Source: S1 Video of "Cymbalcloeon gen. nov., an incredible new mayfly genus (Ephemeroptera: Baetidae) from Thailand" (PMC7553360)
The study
The authors describe a new genus and species of baetid mayfly, Cymbalcloeon sartorii, from larvae collected in two slow headwater streams in Thailand. They examine preserved and slide-mounted specimens, and also photograph and film some live larvae.

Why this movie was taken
It records the gills of a living, untreated larva. Video was taken with an iPhone 11 Pro Max through a Nikon SMZ445 stereo microscope. There is no stain or fluorescent marker; colours are those of the animal and the background. Mature larvae are about 2.5-2.9 mm long, with whitish legs, a dark and yellow patterned body and banded tail filaments. The plate-like gills are on abdominal segments V-VII, on the underside. It is a single view with black bars at both sides, and no printed clock or scale bar. The frame interval, playback speed, and the sex and collection site of this larva are not stated.

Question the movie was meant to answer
What, if anything, do the gills do in a live larva, and how does this relate to what the rest of the body is doing?

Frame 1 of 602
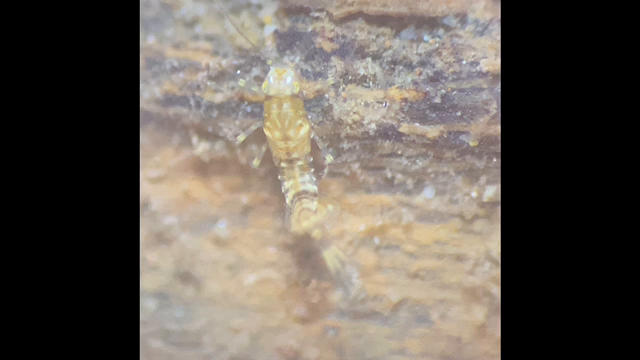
This larva is a small aquatic insect that takes up oxygen by diffusion into an air-filled tracheal system, both across its thin cuticle and probably through its gills. Abdominal muscles drive gas exchange only indirectly, by moving the gills or the body so that depleted water at the surface is replaced. That matters in slow headwaters, where the current does little of this work. In many other mayflies, rows of gills beat rhythmically to ventilate the body, whereas many baetids in fast water hold theirs nearly still. Here the plates are confined to segments V-VII on the underside, so the movie asks whether they move at all, and whether they do so alone or together with the abdomen, legs or tail filaments.

At the start, the larva is standing on the substrate with its legs spread beside the thorax, a gripping posture that anchors the front of the body. The abdomen curves to one side, and its rear is blurred above a dark shadow, so the larva is probably holding it clear of the surface, which would give ventral gills access to open water. A pale projection beside the hind segments may be a gill plate, but a leg or tail filament is not excluded. One still frame cannot show beating.

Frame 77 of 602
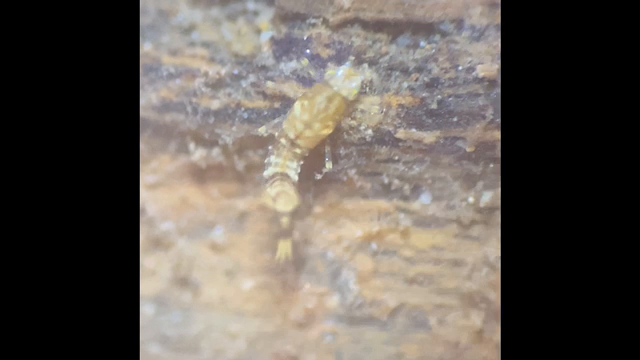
The larva is swinging and lifting its abdomen while its legs support and reposition the thorax, so the ventral gills are being carried through the water by whole-body movement. The abdomen swings across to the opposite side. Its hind segments then alternate between a strongly foreshortened, out-of-focus pose and a lower, more extended one, which supports the earlier idea that the rear is lifted. The thorax rocks forward, back and forward again with the hind feet staying near their footholds, then pivots to a new heading, with the abdomen raised once more.

Abdominal muscles probably bend the segments against this leg support. The stroke could renew water at the gills, but turning, balance or a response to handling would look similar. A translucent rounded lobe appears intermittently beside the hind segments, which strengthens the gill-plate reading. Abdominal twisting alone could expose and hide it, so independent gill beating is not yet shown.

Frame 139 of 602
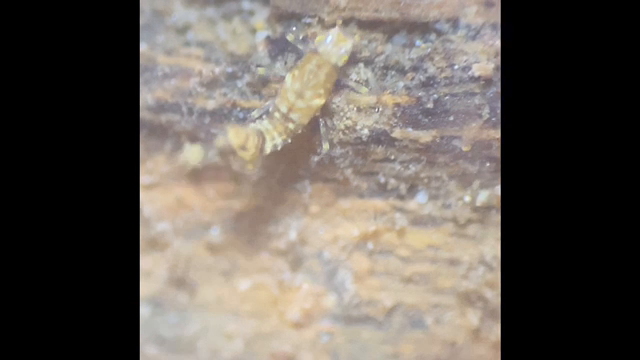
The larva is repeating an abdominal stroke while standing in place on its new heading, with its legs acting as a compliant anchor. The abdomen swings to one flank and the thorax moves forward. The abdomen then returns, twice curls briefly toward the other flank, and ends in a second outward swing like the first. Through all this the visible hind feet stay near their footholds. The thorax slides back between swings, but it keeps the heading it turned to, so the earlier pivot was a real turn with rocking on top of it.

During the side swings the body's shadow separates from the tail, so the gill-bearing segments are well clear of the substrate. Repeated bending here could exchange the oxygen-poor water near the gills and cuticle, probably through alternating contractions of segmental muscles, though a disturbance response remains possible.

The translucent lobes are most likely gill plates. They flare on both flanks when the hind segments curl and shorten, and pale plate-like lobes hang below those segments in the last raised swing. While the abdomen is held low, one lobe goes from narrow to broad with little change of pose. That is hard to explain by twisting alone, though drag could still splay the plates.

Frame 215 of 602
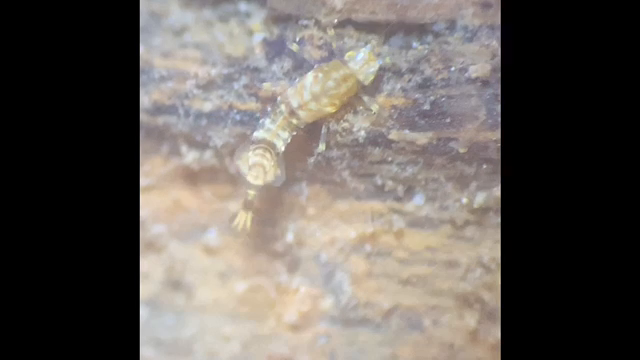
The larva is opening and closing its gill plates while its abdomen lifts and lowers. During a quiet low phase, a translucent lobe on one flank broadens and narrows at least twice while the abdomen sways only modestly. Later, after the abdomen swings back from an outward pose, lobes stand out on both flanks like a skirt around the hind segments, although just before they were tucked nearly out of sight. Twisting should hide one side as it exposes the other, so paired exposure points to plates swung outward at their bases. The sampled frames could still miss a faster beat.

Two large lifts interrupt this. The hind segments rise until they are strongly foreshortened, and pale plate-like lobes hang beneath them in the first lift, so lifting does not simply fold the gills away. The thorax surges forward with each lift. The visible hind foot lets go during the first one and is set down further forward, by roughly a seventh of the body length, so the legs step as well as brace. The tail filaments ride with the abdomen, blurring when raised and fanning when lowered.

Spread plates would probably push more water during such strokes, coupling body and gills in ventilation, but passive splaying by drag remains possible.

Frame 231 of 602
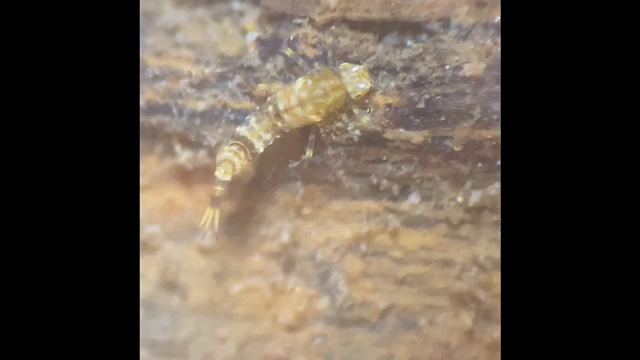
The larva is now moving its gill plates in and out repeatedly, with the abdomen held low and only swaying slightly. The translucent lobes stand out on both flanks, draw in beneath the hind segments until only a narrow margin shows, then spread again, at least three times in this short interval. In one neighbouring pair of poses the abdomen is almost unchanged, yet the plates go from spread to tucked. This strengthens the case for movement at the gill bases and weakens passive carriage or twisting, especially since both sides open and close together.

Muscles at the gill bases probably drive the stroke, pushing stale water off the plates and drawing in fresh water. The plates tend to be tucked when the abdomen swings outward and the thorax rocks with it, while the visible hind foot keeps its hold. That suggests coupled gill and body movements, although recoil from the gill stroke could itself rock the body. The true beat may be faster than these frames resolve.

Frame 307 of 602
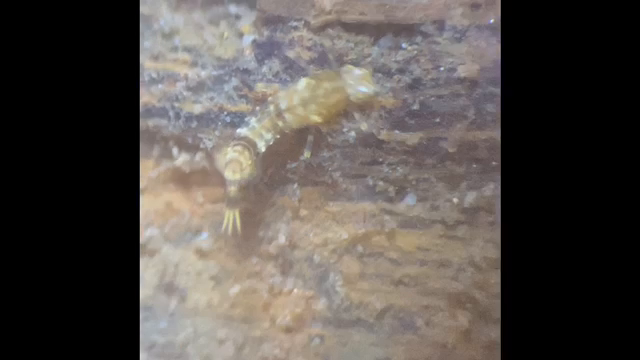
The larva keeps rocking and bending its abdomen while its gills move, but the two flanks do not always match. When the hind segments swing outward and the body curve opens, a broad translucent plate often shows on the inner side of the bend. When they swing back and the curve tightens, the plate shows mainly on the outer side. Body roll or water drag probably contributes to this one-sided exposure.

Two episodes point to the gills' own movement. The abdomen once lifts into a foreshortened, raised pose, and plates flare on both flanks, so raising the abdomen does not by itself tuck them. Near the end, with the abdomen almost still, the plates on both flanks tuck, spread, tuck and begin to show again. Since the hind segments shift very little during that sequence, muscles at the gill bases are its most likely driver.

The visible hind foot keeps its hold while the thorax shifts forward and back above it. This again looks like stationary stirring rather than walking. Abdominal bending could carry the plates through fresh water while they sweep, which probably thins the oxygen-depleted layer around them.

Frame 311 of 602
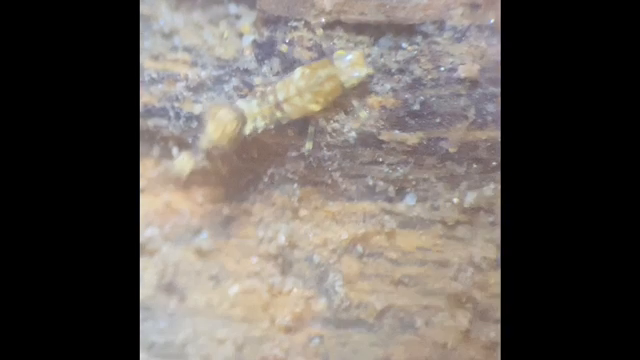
The larva is straightening out of its C-shaped bend in one quick stroke, probably as muscles along the convex flank shorten while those on the concave side relax. Within two frames the hind segments leave their lowered pose and blur as they rise. They then swing outward until the abdomen nearly lines up with the thorax, and the tail filaments foreshorten from a crisp fan into a blurred tuft. The head and thorax shift too, while the visible hind foot moves only slightly, so this is a whole-body stroke on a yielding leg anchor rather than a step.

The gills change with it: thin translucent margins on both flanks are lost by the end, leaving the hind segments compact. The plates may fold actively, or be pressed back by drag. Defocus and motion blur of the raised segments could equally hide them, and an earlier lift kept its plates flared, so folding is not a fixed part of every lift.

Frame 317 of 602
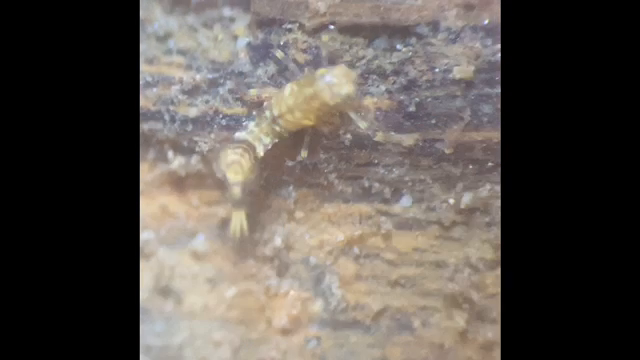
The larva finishes its upstroke, keeps the abdomen raised for a moment, then drops it back into the side bend. The pose in my last note was therefore only partway through the lift. The hind segments rise further until they look like a compact, foreshortened knob, with the shadow well away from the body. They change little between two neighbouring views, then swing down and sideways within about two frames, and the tail filaments fan again. The raised hold lasts no longer than the strokes on either side, so it may be only the turning point of one fast lift and return rather than a separate pause.

The thorax slides forward with the lift and back with the return, while the hind foot shifts little. The legs therefore flex under the load of the stroke without stepping. The head loses sharpness at the drop, but the substrate sharpens at the same moment, so a focus change explains this better than pitching of the body.

No distinct gill plates show on the raised knob, and only thin translucent margins appear beside the lowered segments. Foreshortening and defocus could hide spread plates in the raised pose, so it cannot show tucking. Such strokes would probably replace water around the gills even without independent beating.

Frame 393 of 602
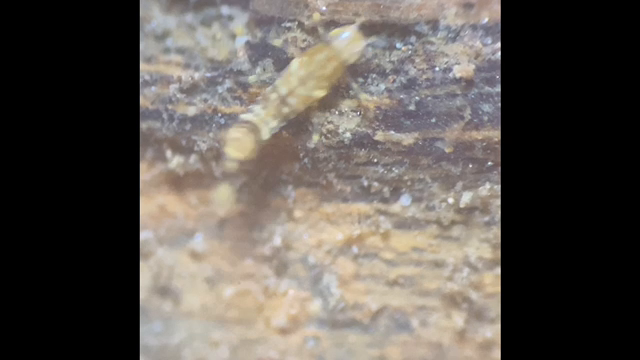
The larva continues its abdominal strokes, then pulls its whole body forward, so stirring in place now gives way to what looks like a step. For most of the interval the visible hind foot keeps its hold, while the abdomen bends inward, lifts and lowers, and the thorax slides over it. By the end, the body has straightened and the head and thorax have advanced along the body axis. The hind foot also appears to have left its old foothold for one further forward, so leg muscles are probably adding propulsion to the abdominal lift. My description of stationary stirring therefore no longer covers the whole behaviour.

The gill plates keep opening and closing through this. They stand out on both flanks or as a broad lobe on the inner side of the bend, are drawn in when the abdomen extends, and spread again as it shortens. They also show as flared margins while the hind segments begin one lift. They are lost at the top of that lift and in the final advance, including now, but those poses are foreshortened and out of focus. The body stroke and plate position are therefore loosely linked at most, and sparse sampling cannot show which leads.

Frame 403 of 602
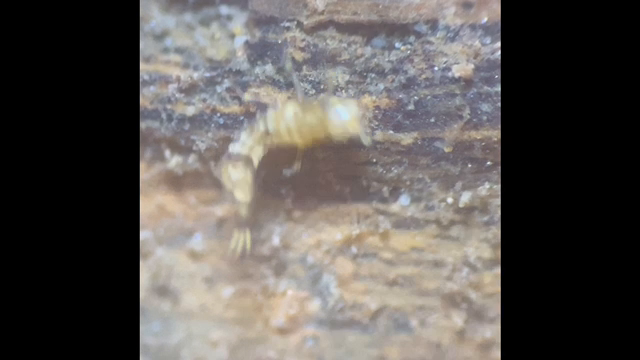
The larva lowers its abdomen, slides back, then bends into a tight side curve, so the forward pull I called a step was largely reversed. Within two frames the raised hind segments drop and the tail filaments fan out. Meanwhile the head and thorax retreat along the body axis, as if the legs are yielding to or pulling against the stroke. The visible hind leg swings back too, and its foot then stays nearly put while the head and thorax rotate above it, last and with visible blur. Segmental muscles on the concave flank probably shorten to make this bend.

As the abdomen comes down, a broad translucent gill plate appears on the inner flank. It narrows to a thin margin as the curve begins, and by the end only a faint margin remains, on the outer flank. This repeats the switch of sides I linked to bending earlier, favouring body roll or drag as a contributor, although muscles at the gill bases could be folding the plate in phase.

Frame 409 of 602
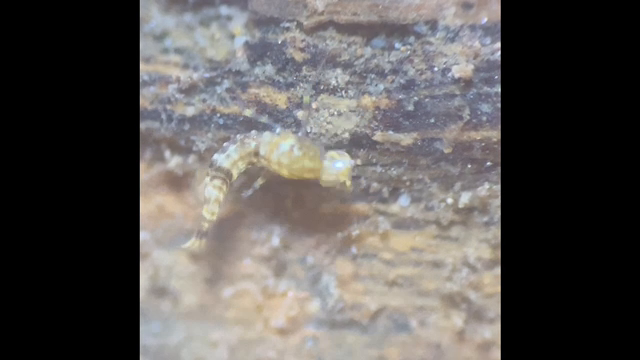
The larva carries on its turn, rotating the head and thorax further toward the concave side of the bend while the gill plates spread and fold behind. The near hind leg swings back as the thorax moves over it, so this leg slips or steps and is no longer a fixed anchor. The body seems to roll as it turns, bringing one flank toward the viewer.

Plates show on both flanks partway through: a rounded lobe stands out on the inner side and streaked plates on the outer side. Within the next two frames the inner lobe disappears and only a faint margin remains outside, although the abdominal curve changes little. The hind segments then appear as a slim, clearly banded taper.

Because these segments are in focus, blur cannot easily explain the loss. Both flanks change together, which also argues against roll alone, since roll should expose one side while hiding the other. Muscles at the gill bases probably fold the plates, perhaps expelling water from beneath the abdomen, although drag during the turn could contribute. The legs and the gills are thus active together here.

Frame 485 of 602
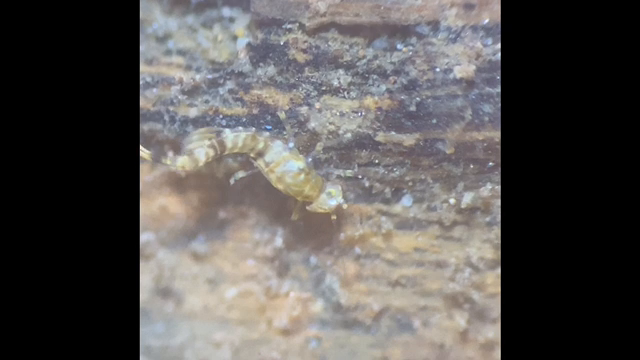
The larva completes its turn, then beats the gill plates on its exposed flank while the abdomen carrying them is held fairly steady. The head and thorax rotate until the body lies on a new heading, rolled so that one flank is in view, and the near hind leg trails behind. The hind abdomen swings outward and extends behind the thorax. Twice the whole body then lunges forward with the abdomen lifted, by up to about a quarter of its length, and slides back again. Smaller lifts and lowerings follow with little displacement.

Between the two lunges, the plates on the convex flank separate into a fan of several streaked blades, then collapse against the segments or blur, while the abdominal bands and thorax stay fairly sharp. Now they are fanned again. Neighbouring views differ more in the plates than in the segments they hang from, so muscles at the gill bases are probably beating them, renewing water at their surfaces without a large abdominal stroke.

Plates are also visible during some of the raised poses, so lifting does not stop them. The far flank's gills are not clear, so paired beating cannot be judged.

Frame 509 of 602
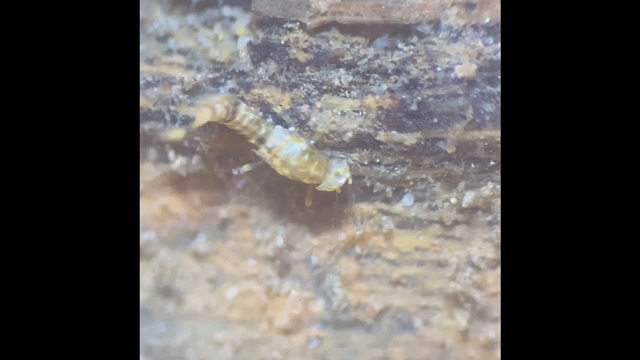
The larva holds its abdomen raised and keeps moving its gill plates there, then breaks the hold with one violent side stroke. The hind abdomen first rises from its lowered bend and swings outward until it nearly lines up with the thorax. It stays near that position with small bobs for several views, then whips into a tight side bend and recovers to the raised pose. The bend is strongly blurred, while the thorax and head stay fairly sharp, so segmental muscles in the abdomen probably drive most of this stroke. Apart from an initial small shift, the visible hind foot keeps its hold, suggesting the legs are bracing rather than stepping.

The gill plates do not stay tucked in the raised pose. During the hold they stand out from the outer flank as a stacked fan, close to a smooth margin, and fan out again, with only small changes in the abdomen. This weakens the idea that lifting folds the gills, and supports a drive from muscles at their bases. The plates are lost only in the blur of the side stroke.

Held clear of the substrate, beating plates would probably draw in fresh water, and the sweep would stir the surrounding water further.

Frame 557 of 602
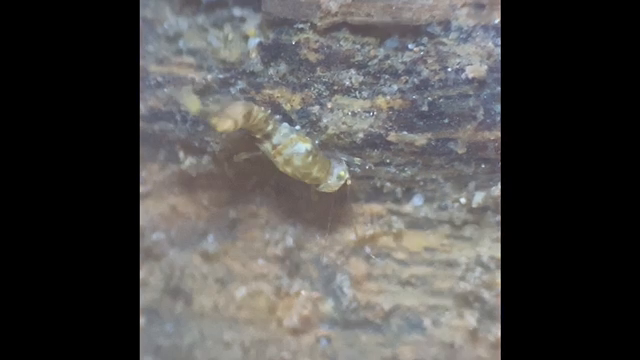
The larva alternates raised holds with two fuller strokes in which the abdomen bends down to the side and recovers, while its gill plates go on moving. The hind segments drop and curl inward, extend back near the line of the thorax, curl again and return. They end shortened, blurred and lifted, with the tail filaments reduced to a soft tuft. Most bending lies toward the rear, so segmental muscles there probably drive these strokes.

The legs give way once. After the first curl, the head and thorax slip back relative to the substrate, and the visible hind foot shifts back with them by a small amount, then holds. At the end the leg becomes dim and blurred without clearly leaving its place, so no step is shown. The bracing I described last was therefore only partial.

Between the strokes, gill plates show along the outer flank of the raised abdomen, at times separated from the segments and at other times lying close against them. They are indistinct in the final lifted pose, where body blur would hide them. The gills thus probably keep ventilating through both raised holds and sweeps, rather than shutting down when the abdomen is up.

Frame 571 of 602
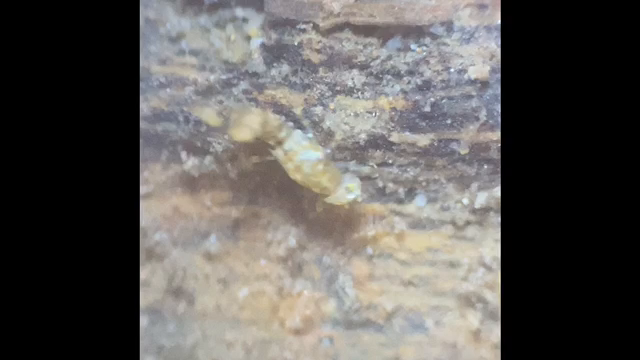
The larva makes one more full abdominal stroke, then surges forward with its hind segments raised again. The abdomen first unrolls from its lifted, shortened pose into a longer outward arch with the tip bent down to the side, as the segments spread and their bands become distinct. It then shortens back to the lift, while the thorax and the visible hind foot hardly move. Abdominal muscles probably drive this stroke against braced legs.

The surge follows within about two frames: head, thorax and abdomen advance together along the body axis relative to the substrate, and the near hind leg blurs as it is carried along. A step, or a push from the other legs, is likely. This resembles the earlier lunges, in which a forward movement of the body went with a lifted abdomen.

Pale streaks along the arch's outer flank are probably exposed gill plates. Stacked margins are still visible there as the abdomen begins to lift again, and are lost only when the whole hind body blurs in the surge. Whether the plates fold at that moment cannot be told, and body blur prevents separating gill motion from the stroke.

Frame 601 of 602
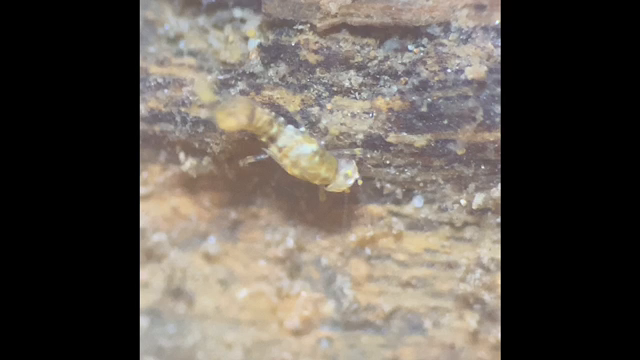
The larva extends its abdomen once more and holds it out with the gill plates exposed, then ends raised again. The hind segments unroll from their foreshortened lift into an outward arch with distinct bands, as the tail filaments fan out. They stay extended for longer than in the preceding lift, dip briefly into a blurred, shortened pose and partly recover, then rise into a final lift that looks nearly steady. Segmental muscles probably power these changes.

As the abdomen extends, the head and thorax slide back and the visible hind foot shifts back too. The body then creeps slightly forward over a nearly still foot. The surge I described last was therefore partly reversed, more like recoil on slipping legs than sustained walking.

Throughout the extended hold, stacked gill plates stand out from the outer flank and shift between a closer and a more open fan while the segments beneath change little. They blur into the body in the final lift. Overall, the movie shows gills that spread and fold during raised, extended and lowered poses. Some of this occurs with little body change, so muscles at the gill bases probably contribute. Respiratory ventilation is likely, but oxygen uptake is not measured, and the movie does not settle whether gills or body lead.

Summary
The larva probably takes up oxygen through its thin cuticle and gills into air-filled tracheae, so it benefits from renewing the water beside them, especially in slow streams. Throughout the movie it made abdominal strokes on legs that alternately held, yielded and stepped. The frame interval is unknown, so times are frame numbers. Early on (1-139), it swung and lifted the hind abdomen and made a lasting turn (57-63). By 215, translucent gill plates stood out on both flanks, and by 231 they had spread and tucked repeatedly while the abdomen only swayed. They did so again with the abdomen almost still (299-307), and were flared on both flanks in one raised pose (253-257). A second, larger turn followed (401-415). Then plates on the exposed flank fanned and closed beside fairly sharp segments (437-447, 485). They kept moving through raised or extended holds (489-501, 519-549, 579-595). Forward lunges with a lifted abdomen (389-393, 431-433, 447-449, 571-575) were wholly or partly reversed.

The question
The movie answers partly. The gills are mobile: they repeatedly spread from beneath the hind segments and fold back. The best evidence is 215-231 and 299-307, where plates on both flanks changed with little change in abdominal pose, supported by the fanning blades at 437-447 and 489-501. In 215-231 the tucked views are about six frames apart, though only alternate frames were examined and a faster beat could be missed. Gill movement accompanies abdominal lifting, bending and extension, while the legs brace, slip or step and the tail filaments ride along. It is not tied to one body pose: plates are seen spread and folded in lowered, extended and raised positions, and many raised views are too blurred to judge. In another baetid, Cloeon, gills on the first six abdominal segments are motile and those on the seventh are not (PMC11597413), so mobility within the family is not new. Ventilation is the likely function, but neither water flow nor oxygen uptake was measured. Beat rate, and whether gills or body lead, remain unresolved.

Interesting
1. The strongest bending seems to lie just in front of the gill-bearing segments, which swing almost as a unit (231, 393). A flexible joint there could carry all the gills through fresh water together. I am moderately unsure, because foreshortening exaggerates bends. Side-view filming with segment tracking, and muscle imaging, would test it.

2. The abdomen is sometimes held out or raised while the plates keep fanning (489-501, 579-589). Holding the gills away from the substrate could let them draw in fresh water, or the holds could be postural. That plates move during the holds is fairly secure; the function is not. High-speed filming with tracer particles at different oxygen levels would distinguish these; ventilatory holds should become more frequent in low oxygen.

3. The body lunges forward, by up to about a quarter of its length, and then slides back (389-397, 429-455, 571-595), yet its two turns persist. The lunges may be stroke recoil on slipping legs, or failed walking under disturbance. I am fairly sure of the reversals, unsure of the cause. Tracking all feet in undisturbed larvae, on rough and smooth surfaces, would help.

